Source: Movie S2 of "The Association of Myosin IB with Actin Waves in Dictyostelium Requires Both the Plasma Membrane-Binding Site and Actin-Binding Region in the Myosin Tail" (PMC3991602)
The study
The authors express GFP-tagged normal or mutant myosin IB in Dictyostelium cells lacking their own myosin IB (myoB-null, AX2 background), and ask which parts of the molecule matter for its association with actin waves, F-actin formations that travel along the ventral (substrate-facing) membrane.

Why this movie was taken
It is a live example of the N154A mutant, a point mutation in the myosin head expected to strengthen its binding to F-actin. Left panel, green: GFP-N154A. Middle panel, red: mRFP-lifeact, which binds F-actin. Right panel, grey: apparently a transmitted-light view of the same field (not described in the paper). Cells were starved for 30 min, then 1 µM latrunculin A was added, the authors' standard condition for following waves. Confocal microscopy, 63x lens, optical slice about 1 µm unless stated otherwise. One frame every 5 s, 25 frames, about 2 min. No clock or scale bar is visible in the frames.

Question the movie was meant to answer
How do F-actin structures at the bottom of the cell change over time, and how does the distribution of N154A compare with that of F-actin?

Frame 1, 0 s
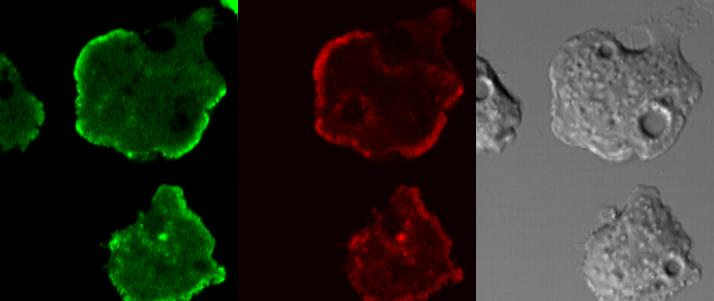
These are starved Dictyostelium amoebae whose only myosin IB is the GFP-tagged N154A mutant. Myosin IB is a single-headed motor: its head binds actin filaments, and its tail binds acidic membrane lipids and carries a second actin-binding site, so it can link cortical actin to the plasma membrane. In other work, waves are walls of Arp2/3-branched actin on the ventral membrane, assembling at the front and disassembling behind; each encloses an inner area rich in Arp2/3 and the lipid PIP3, set against a poorer external area (PMC2851664). Latrunculin sequesters actin monomers, and this partial dose perturbs the actin system in a way that favours waves. The test is whether a head expected to grip F-actin more tightly still follows the changing actin, or lags on older filaments.

At the start, the upper cell has most of its F-actin in a band around much of its ventral margin, and N154A is enriched along the same edge. Its interior is already patterned: a dotted lifeact ring, about a quarter as wide as the cell, encloses a patch as poor in lifeact as the cell's centre, while the area below the ring is clearly richer. A fainter inner band runs beneath the concave upper edge. N154A marks both weakly above its diffuse pool. These look like boundaries between actin-rich and actin-poor membrane, though one frame cannot show whether they travel. The lower cell carries scattered actin foci inside its margin, the brightest matched by N154A, so the mutant already concentrates at F-actin.

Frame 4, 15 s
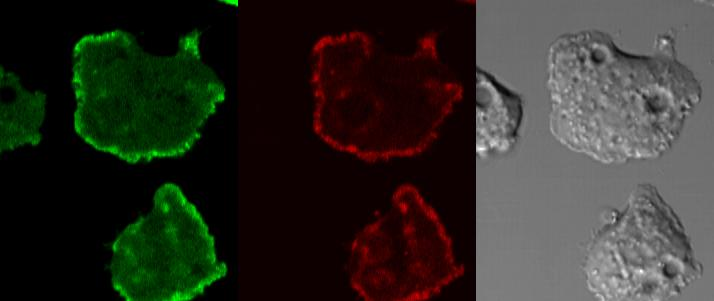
The upper cell is losing actin-rich area from within while its margin remodels. The interior ring widens by about a third, and the patch it encloses stays as poor in lifeact as the cell's centre, so an actin-poor hole is growing. The ring dims in both markers, and the inner band beneath the concave edge is almost gone by 15 s. This is probably a boundary retreating into actin-rich membrane rather than actin coating an organelle.

The left and upper-left margin loses about 30% of its lifeact and becomes beaded, but it does not part into separate segments. N154A falls by the same amount, mostly between 10 and 15 s, whereas lifeact falls mainly before 10 s: a hint of a lag of about 5 s on fading cortex. Elsewhere, a weakly labelled bulge on the lower margin fills with both markers by 10 s, so N154A joins new actin within about 5 s. The broad extension at the top withdraws into a narrow stub rich in both, probably cortex gathered as it retracts.

In the lower cell, the brightest shared focus is gone by 10 s in both channels, and an actin-poor patch opens in the middle. In other work, normal myosin IB in waves is replaced with a half-time of about 2 s (PMC2851664), so 5 s sampling could miss a short delay.

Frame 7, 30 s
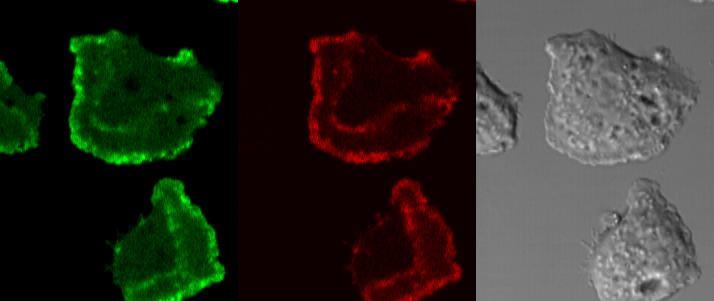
The upper cell's growing actin-poor hole breaks through to the actin-poor centre, and what remains of its wall strengthens into a wave-like arc. The upper right side of the ring is gone by 20 s; the lower rim then brightens about fivefold by 30 s and lengthens toward the right-hand margin. This rim barely advances, so new polymerization along the membrane probably dominates over travel here. N154A rises on it at least as fast as lifeact: both are faint at 20 s, and both are strong at 25 s. The mutant therefore shows no recruitment delay on this wall at 5 s sampling. No vacuole is visible at that position in transmitted light, which also argues against actin around a large vacuole.

The margin recovers in both markers, and the lower band becomes broader, so the earlier weakening was transient. The cell's two large vacuoles, one near the upper lobe and one to the right, shrink from view by 25 to 30 s, probably contractile vacuoles emptying.

The lower cell goes through a similar change: its actin-poor patch widens, its left interior foci disappear, and the patch ends bordered by two bands. Both markers are richer in the bands and in the area on their right, resembling the actin territories separated by waves in other work.

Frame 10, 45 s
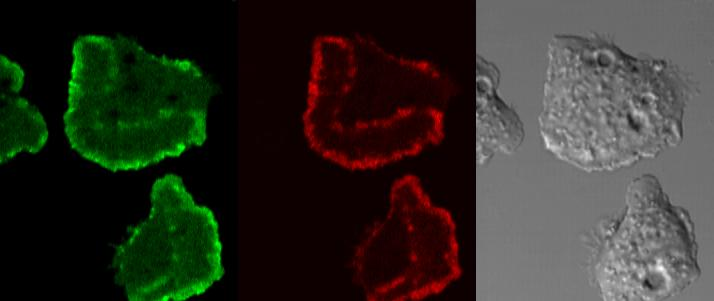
The upper cell has joined its interior arc to the marginal band, so one looped actin wall now borders a U-shaped territory along its left, lower and right sides. The arc reaches the right margin by 35 s and curves into it by 40 s, while the upper-left limb sharpens. Its middle hardly moves, so this still looks more like assembly and lateral joining than travel, although its right part begins to shift toward the outer margin. The territory's left and lower edges push out slightly, whereas the right tip outside the loop loses both markers and withdraws, leaving fine fibres in transmitted light, probably retraction fibres.

The older, lower-left part of the arc fades again, losing about two-thirds of its lifeact and of its N154A excess between 30 and 45 s, so the mutant leaves it in step with F-actin. Relative to lifeact, N154A is only about half as enriched on inner walls as on the outer margin. F-actin alone therefore may not set its level; membrane lipids could contribute, and so could the greater amount of membrane in the optical slice where the cell edge curves up.

In the lower cell, the upright band loses about 40% of its peak and breaks into sparse foci, but lifeact stays about twice as strong on its right, so the boundary persists. N154A declines with lifeact, giving no sign that the mutant lingers.

A round vacuole reappears near the upper cell's top by 40 s, close to where one vanished.

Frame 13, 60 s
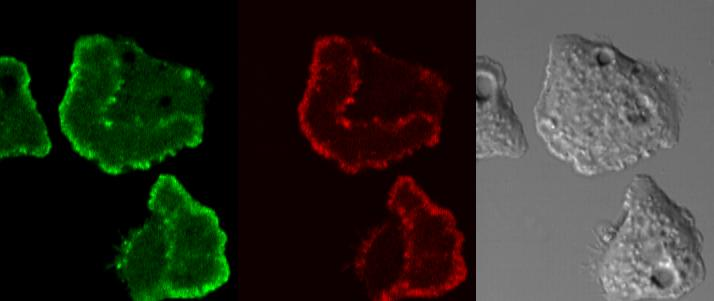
The upper cell is rebuilding part of its inner actin wall, and N154A builds up where the rebuilding is strongest. Small foci appear at the corner of the loop by 50 s, brighten by 55 s and extend up the left limb as a beaded chain by 60 s. Lifeact becomes beaded in the same places, and the limb's lower part shifts toward the actin-poor interior, clear local travel. The right half of the lower limb moves the other way, toward the outer margin, so the actin-rich territory widens on the left and narrows on the right. In other work, wave-bounded areas likewise grow and shrink reciprocally as waves change direction (PMC2851664).

On the advancing left limb, lifeact and N154A both about double. Relative to lifeact, N154A is little higher there than on the patchier lower limb, so it mainly follows how much F-actin is present; a preference for fresh actin is not evident yet. The territory's left edge still pushes outward, while its lower margin becomes scalloped in both markers, probably through uneven protrusion.

In the lower cell, the upright wall reassembles into a nearly continuous beaded band with N154A on it, and its lower half shifts toward the actin-poor side. The sparse foci at 45 s were thus a temporary weakening, not the wall's loss.

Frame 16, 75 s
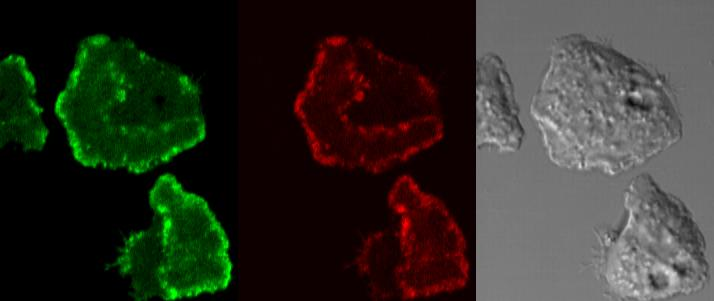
The upper cell is turning the left limb of its inner actin wall into a spur that advances into the actin-poor interior. Lifeact and N154A extend along it together by 65 s, break into beads by 70 s and gather in a cluster near its tip by 75 s. At the corner left behind, both markers fade by similar proportions, so N154A does not stay on the dismantling wall. On the spur, N154A rises relative to lifeact and is about a third higher than at the corner by 75 s. This modestly supports a preference for newer, advancing actin. The right half of the lower limb keeps retreating toward the outer margin, narrowing the territory there. Along the outer margin, the left edge pushes into a blunt point while the band breaks into segments in both markers.

In the lower cell, the upright wall becomes denser in both markers, its upper lifeact peak nearly doubling, and its middle shifts slightly toward the actin-poor side. That side's upper edge withdraws while the opposite margin pushes outward, so the wall increasingly resembles a front entering a retracting region.

The upper cell's top vacuole vanishes between 65 and 70 s, and the left neighbour's between 70 and 75 s, probably contractile vacuoles discharging water. The upper cell's vacuole had vanished from nearly the same place at about 20 s, which fits a repeated fill-and-empty cycle.

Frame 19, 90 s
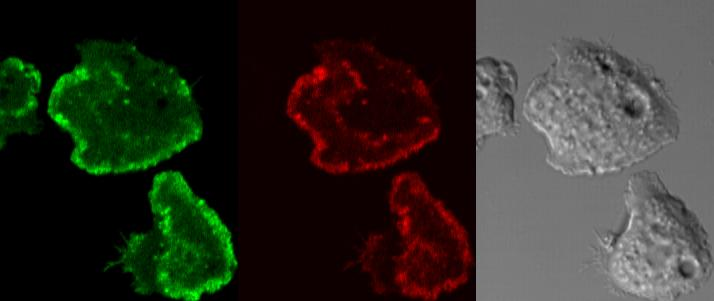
The upper cell is moving its actin-rich territory away from the top and toward the left. The top stub, still rich in both markers at 80 s, dims by 85 s and has lost its marginal band by 90 s. Meanwhile the left edge swells into a broad lobe, and a notch forms below it. Network disassembly at the top, with continued assembly at the lobe, would explain this. N154A disappears from the top with lifeact, so it does not visibly linger on a dismantling cortex.

The spur advances until about 80 s, then stalls as a short oblique segment. By 90 s lifeact arches between it and a bright margin clump, probably the territory's new upper border; N154A is weaker on the spur than on the clump, but so is lifeact, and their proportions are similar. The lower limb shifts further toward the outer margin and fragments. N154A thins more than lifeact along its middle by 90 s, yet both stay strong on a short bar at its right end. F-actin therefore does not fully predict N154A, and actin state or membrane composition may also matter.

In the lower cell, the upright wall's lower half frays as interior foci appear in both markers and the right margin bulges outward, so its entry into the retracting side has not continued.

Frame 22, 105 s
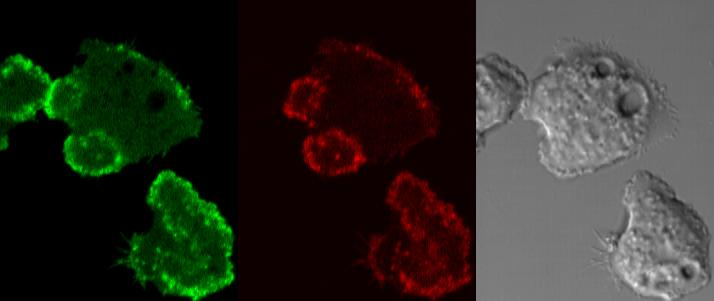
The upper cell's single actin-rich territory breaks into two small ones, each enclosed by its own actin wall. From 95 s the middle of the lower margin loses both markers; the right corner follows by 105 s and withdraws, leaving retraction fibres. Meanwhile inner walls close off the two left-hand lobes, the lower by 100 s and the upper by 105 s, probably through disassembly between them and fresh polymerization across their bases. Splitting of waves has been seen in other work (PMC2851664). N154A joins the lower lobe's new wall within 5 s. At the right corner it leaves ahead of F-actin, losing about half its excess by 100 s while lifeact falls by roughly 15%, the opposite of clinging. Relative to lifeact, N154A is similar on the two inner walls and higher on the lower lobe's outer margin. Its brightness where the upper lobe meets the neighbour may include the neighbour's N154A, since that cell shows no lifeact.

In the lower cell, foci of both markers spread into the formerly actin-poor side, blurring the upright wall.

The upper cell's top vacuole refills by 100 s, supporting its identity as a contractile vacuole, and the larger one on the right swells as well.

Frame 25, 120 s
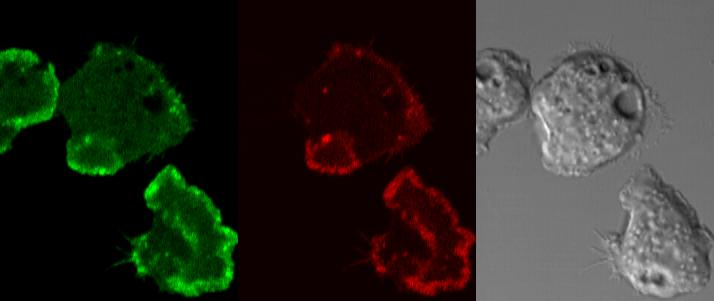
The upper cell dismantles its upper-left territory and keeps only the lower one, while its attached area shrinks by about a tenth and its right side rounds up. The lifeact ring contracts toward the margin by 110 s, leaves a remnant at 115 s and is gone by 120 s. N154A is already faint on the ring at 110 s, so it shows no sign of outlasting F-actin. Most of the persisting bright contact edge must therefore belong to the neighbour.

The surviving lobe's margin breaks at 110 s and heals by 115 s in both markers. Its inner wall dims in lifeact except at one shared focus, and N154A dims with it; N154A stays strongest on the lobe's outer margin. An interior spot appears in both at 115 s; by 120 s only lifeact remains, possibly a brief endocytic actin patch.

The lower cell clears its middle of F-actin again and forms a new upright wall by 110 to 115 s, with N154A on it. This wall lies about a quarter of the cell's width inside the formerly actin-rich side, so the actin-poor area has gained ground. Its margin consolidates into broad bands.

Overall, N154A follows remodelling F-actin closely, usually without visible lag but in differing proportion, so tighter binding does not visibly trap it on old actin. A normal-myosin comparison is still needed.

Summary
Dictyostelium actin waves are polymerizing networks on the ventral membrane. They persist by assembling in some places while disassembling in others, and in other work they border Arp2/3- and PIP3-rich areas (PMC2851664). Myosin IB can bind both F-actin and acidic lipids, so its distribution can reflect either partner.

In the upper cell, a ring around an actin-poor hole widened from 0 to 15 s and opened into the actin-poor centre by 20 s. Its lower rim brightened by 30 s and joined the margin by 45 s, leaving a U-shaped actin-rich territory. From 45 to 80 s its left inner wall advanced and sent out a spur, while the right half of its lower wall retreated toward the margin. The territory withdrew from the top and pushed left (90 s), then split into two lobes (105 s), of which only the lower survived at 120 s. Where actin assembled, the edge often protruded; where it disappeared, the edge often withdrew and left probable retraction fibres.

The lower cell formed a wall between actin-rich and actin-poor regions by 30 s. The wall's lower half moved toward the poor side until about 75 s; the boundary blurred around 95–105 s, and a new wall formed deeper in the rich side by 115 s. N154A accompanied these changes in both cells.

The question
The movie answers this partly. Ventral F-actin structures change within 5–10 s: they assemble, join, fragment, close into loops and disappear. Their walls also travel, advancing in one place while retreating in another (45–90 s).

N154A largely overlaps with F-actin and generally appears and leaves with it. It rose on the first arc as fast as lifeact (20–30 s) and faded in step with it (30–45 s). Small timing differences went both ways: N154A fell about 5 s later on the left margin (0–15 s) but earlier at the right corner (95–100 s). The mutant therefore shows no consistent lingering on dismantling actin. The proportion is not constant: relative to lifeact, N154A is roughly twice as high on the margin as on inner walls before the split. Normal myosin IB in waves exchanges with a half-time of about 2 s (PMC2851664), so 5 s frames could miss a modest slowing. Without normal myosin IB filmed the same way, the mutation's effect remains unknown.

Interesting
1. N154A is favoured at the outer margin over inner walls, and a second N154A movie from the study shows the same bias, about 1.6-fold. Membrane lipids or filament age may set myosin IB's level, but the curved edge may simply hold more membrane in the slice. The mismatch is clear, its cause uncertain. Testing would combine ratio imaging with a plain membrane marker, PIP2 or PIP3 sensors, Arp2/3 markers and tail mutants.

2. The upper-left lobe collapsed as it met the neighbour (105–120 s), while N154A stayed bright at the contact, probably in the neighbour. Contact may suppress actin assembly on one side, but this is one event in a territory already fragmenting, so confidence is low. Many collisions could be compared with contact-free collapses, with both cells carrying different actin markers.

3. A vacuole near the upper cell's top vanished at about 15–25 s and again at 65–70 s, refilling by 40 s and by 100 s, so it is probably a contractile vacuole emptying roughly every 50 s. Both times it lay beside the actin-rich territory's wall rather than deep in actin-poor membrane, so no link to low actin is evident. In streaming cells, contractile vacuoles gather at the rear (PMC9344532). Dajumin-GFP with lifeact, under varied osmolarity, could test whether discharge depends on local cortical actin.

